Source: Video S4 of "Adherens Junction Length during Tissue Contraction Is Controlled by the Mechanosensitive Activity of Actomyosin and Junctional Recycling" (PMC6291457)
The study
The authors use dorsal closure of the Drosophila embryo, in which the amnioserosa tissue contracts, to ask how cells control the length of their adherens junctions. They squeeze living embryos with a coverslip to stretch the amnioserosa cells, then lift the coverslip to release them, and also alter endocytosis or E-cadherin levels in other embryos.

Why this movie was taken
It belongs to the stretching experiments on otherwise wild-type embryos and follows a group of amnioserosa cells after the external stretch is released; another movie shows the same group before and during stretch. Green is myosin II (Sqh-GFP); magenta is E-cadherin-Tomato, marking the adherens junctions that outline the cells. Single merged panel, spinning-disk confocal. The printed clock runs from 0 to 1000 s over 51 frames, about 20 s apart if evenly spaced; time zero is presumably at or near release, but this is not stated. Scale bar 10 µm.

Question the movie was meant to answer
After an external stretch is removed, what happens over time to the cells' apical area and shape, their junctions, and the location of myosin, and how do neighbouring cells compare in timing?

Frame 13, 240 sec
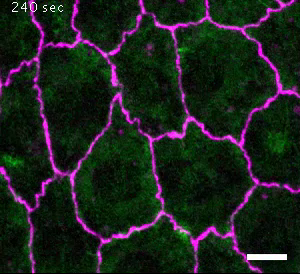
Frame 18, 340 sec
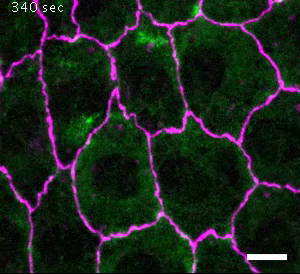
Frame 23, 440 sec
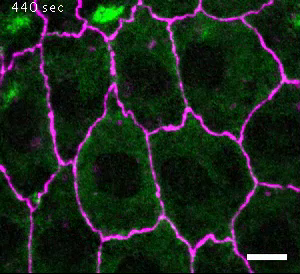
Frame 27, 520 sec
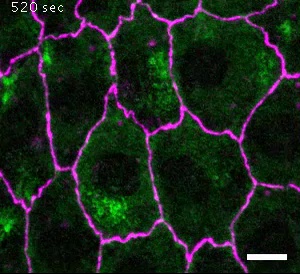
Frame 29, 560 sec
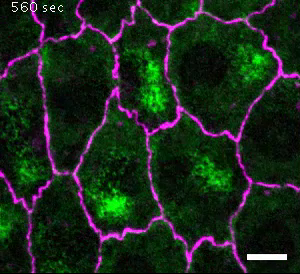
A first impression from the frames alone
Folds that load junctional myosin are later smoothed, whereas a fold without sustained myosin persists. Seen: the central–lower border carries a compact myosin focus at a bend around 240–300 s and is straighter by 340 s. When the cell below contracts at 680–720 s, the same border is thrown into a hairpin whose two limbs look offset side by side. Myosin fills or lines that fold from about 740 to 880 s, and the border is a smooth line again by about 940–1000 s. The stepped left–upper-middle border also gains myosin at its steps from about 700 s and then straightens. The central–upper-middle fold never shows comparable sustained myosin on the junction and is still folded at 1000 s. Inference: myosin recruited to the bend itself, rather than along the whole junction, may help remove slack; curvature could equally recruit myosin, or both could follow end-to-end pulling. Counterexample: a focus near a vertex of a left-edge cell at 460–480 s left no lasting straightening.

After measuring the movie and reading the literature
Folded cell borders straighten with or without myosin
After stretched fly-embryo cells are released, two folded cell borders gain patches of the motor protein myosin and then straighten, but most folded borders in the same movie straighten without such patches, usually as their ends move apart.

The first reader proposed that folds loading junctional myosin are later smoothed while a fold without it persists. The individual sequences are visible, but the contrast does not survive counting.

Two borders do what was described. Between the central cell and the cell below, a pulse makes a hairpin at frames 31-37 that is dark in myosin. Myosin fills one limb at frames 38-46, and the border is nearly straight at frame 51 while its ends stay 7.6-7.7 µm apart. On the left-lower/upper-middle border, myosin gathers on the steps, but the final straightening comes as the ends move from 10.7 to 13.3 µm apart; the same border had straightened earlier without strong myosin. The contrasting central/upper-middle fold first improved to 0.91 without myosin, then deepened to 0.77.

Across the movie I counted 18 episodes in which a border became folded. Of those with strong myosin along the border, 2 of 3 straightened; of those without, 9 of 15 did. Of the 11 that straightened, 8 did so as their ends separated. Three lost slack without separation, and only one of these carried strong myosin along its length. The numbers are small and from one embryo, so they show only that myosin is not required and that the named contrast is not general.

Some measurements lean the other way. For single bends, local myosin predicts a little straightening beyond end displacement (+0.009 against +0.014 per SD; time-shift p = 0.04 at 60 s, 0.07 at 100 s), and myosin-rich bends vanish somewhat more often (29% against 15% at 100 s, 32% against 26% at 160 s). The adjusted effect was not detected before stretch or with E-cadherin overexpression, and Rab5DN was equivocal. Borders tended to be slack two to three minutes before myosin peaked, which fits recruitment after buckling.

On the clearest border E-cadherin thinned just before myosin arrived, resembling the transient myosin at E-cadherin discontinuities in the paper's Figure 4A, though another border thinned without strong myosin.

The paper already reports that ruffled junctions recover straightness after release (Figures 6 and S6) and associates junctional myosin with shortening of stretched junctions (Figure 2G). Neither text nor the figures viewed follow myosin on a fold to that fold's fate.

What is seen: one border in one embryo loses slack with myosin on its fold. What is untested: whether that myosin acts. The likelier account is pulse-driven buckling, reopening by end displacement and known slack removal. Local control of Rho at single folds, in three dimensions and in several released embryos, would decide.

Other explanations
1) Myosin on the bend actively removes slack; about 0.12. For: 13-17 timing at constant D; weak bend coefficient. Against: 9 of 15 episodes straighten without strong myosin; 1 of 3 slack-loss episodes without end separation carries it; no detection before stretch (p = 0.33-0.37) or with E-cadherin overexpression (negative, p = 0.7-0.9); one embryo, several lags tried. Untested causally.

2) Myosin is drawn to thinned or broken E-cadherin (paper Fig 4A, 4B); about 0.4 as a trigger, compatible with the best explanation. For: minimum E-cadherin on 13-17 falls 140 (frame 25) to 63-65 (frames 35-37), then myosin rises from frame 38 and E-cadherin recovers to 90-140. Against: 7-13 thins to 37 at frame 51 without strong myosin; peak myosin is beside, not at, the minimum; the trace may cross cytoplasm between limbs.

3) Overlapping or tilted membranes brighten both channels; about 0.15 as sole cause. For: hairpin geometry and near-saturation. Against: the hairpin is deepest at frames 33-37 while dark in myosin.

4) Myosin at border ends or vertices matters and my end trimming hides it; about 0.15. For: 12-17 straightens 0.86 to 0.93 with raw green 229 near a vertex; 13-18 has a focus at its right vertex in frames 39-43. Using untreated green >=200 instead, 4 of 6 episodes straightened against 7 of 12. Against: that ratio is still not different, and D rises 1.65 µm on 12-17.

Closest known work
PMC6291457 (opened, the source, and nearest): same cells and movie; excess-length removal after release, transient myosin at E-cadherin discontinuities, myosin with shortening of stretched junctions. Left as new: only the description of myosin filling one hairpin limb before that border loses slack, one border in one embryo.

PMC11175506 (opened, passages only): says amnioserosa junctions wrinkle through fast actomyosin contractions over seconds to minutes, supporting pulse-driven buckling; its own folds are slow and in histoblasts.

PMC8061695, PMC4775222, PMC9209458 (not opened; search openings only): ratchets in junction change, interface growth by neighbouring pulses, myosin-driven junction contraction; related principles, other systems.

Searches for Rho flares, RhoA-driven junction endocytosis and amnioserosa non-autonomous elongation did not return the papers sought, so absence in print is not established.

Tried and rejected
Episode count at three rise and two myosin thresholds: no separation at any. Whole-border regression: small at 60 s only, none before stretch (a check crashed and was rerun). Bend-level regression, time-shift null, leave-one-border-out, three other conditions: weak positive after release, null or equivocal elsewhere; segmentation of mmc10 and mmc8 has wrong borders at the edges, so those nulls are weaker. Curvature-before-myosin lag: present after release, absent before stretch. E-cadherin gap as sufficient trigger: rejected by 7-13. Frame repeats or bleaching: rejected. Exact hairpin length could not be measured. The left-edge counterexample was not pursued.

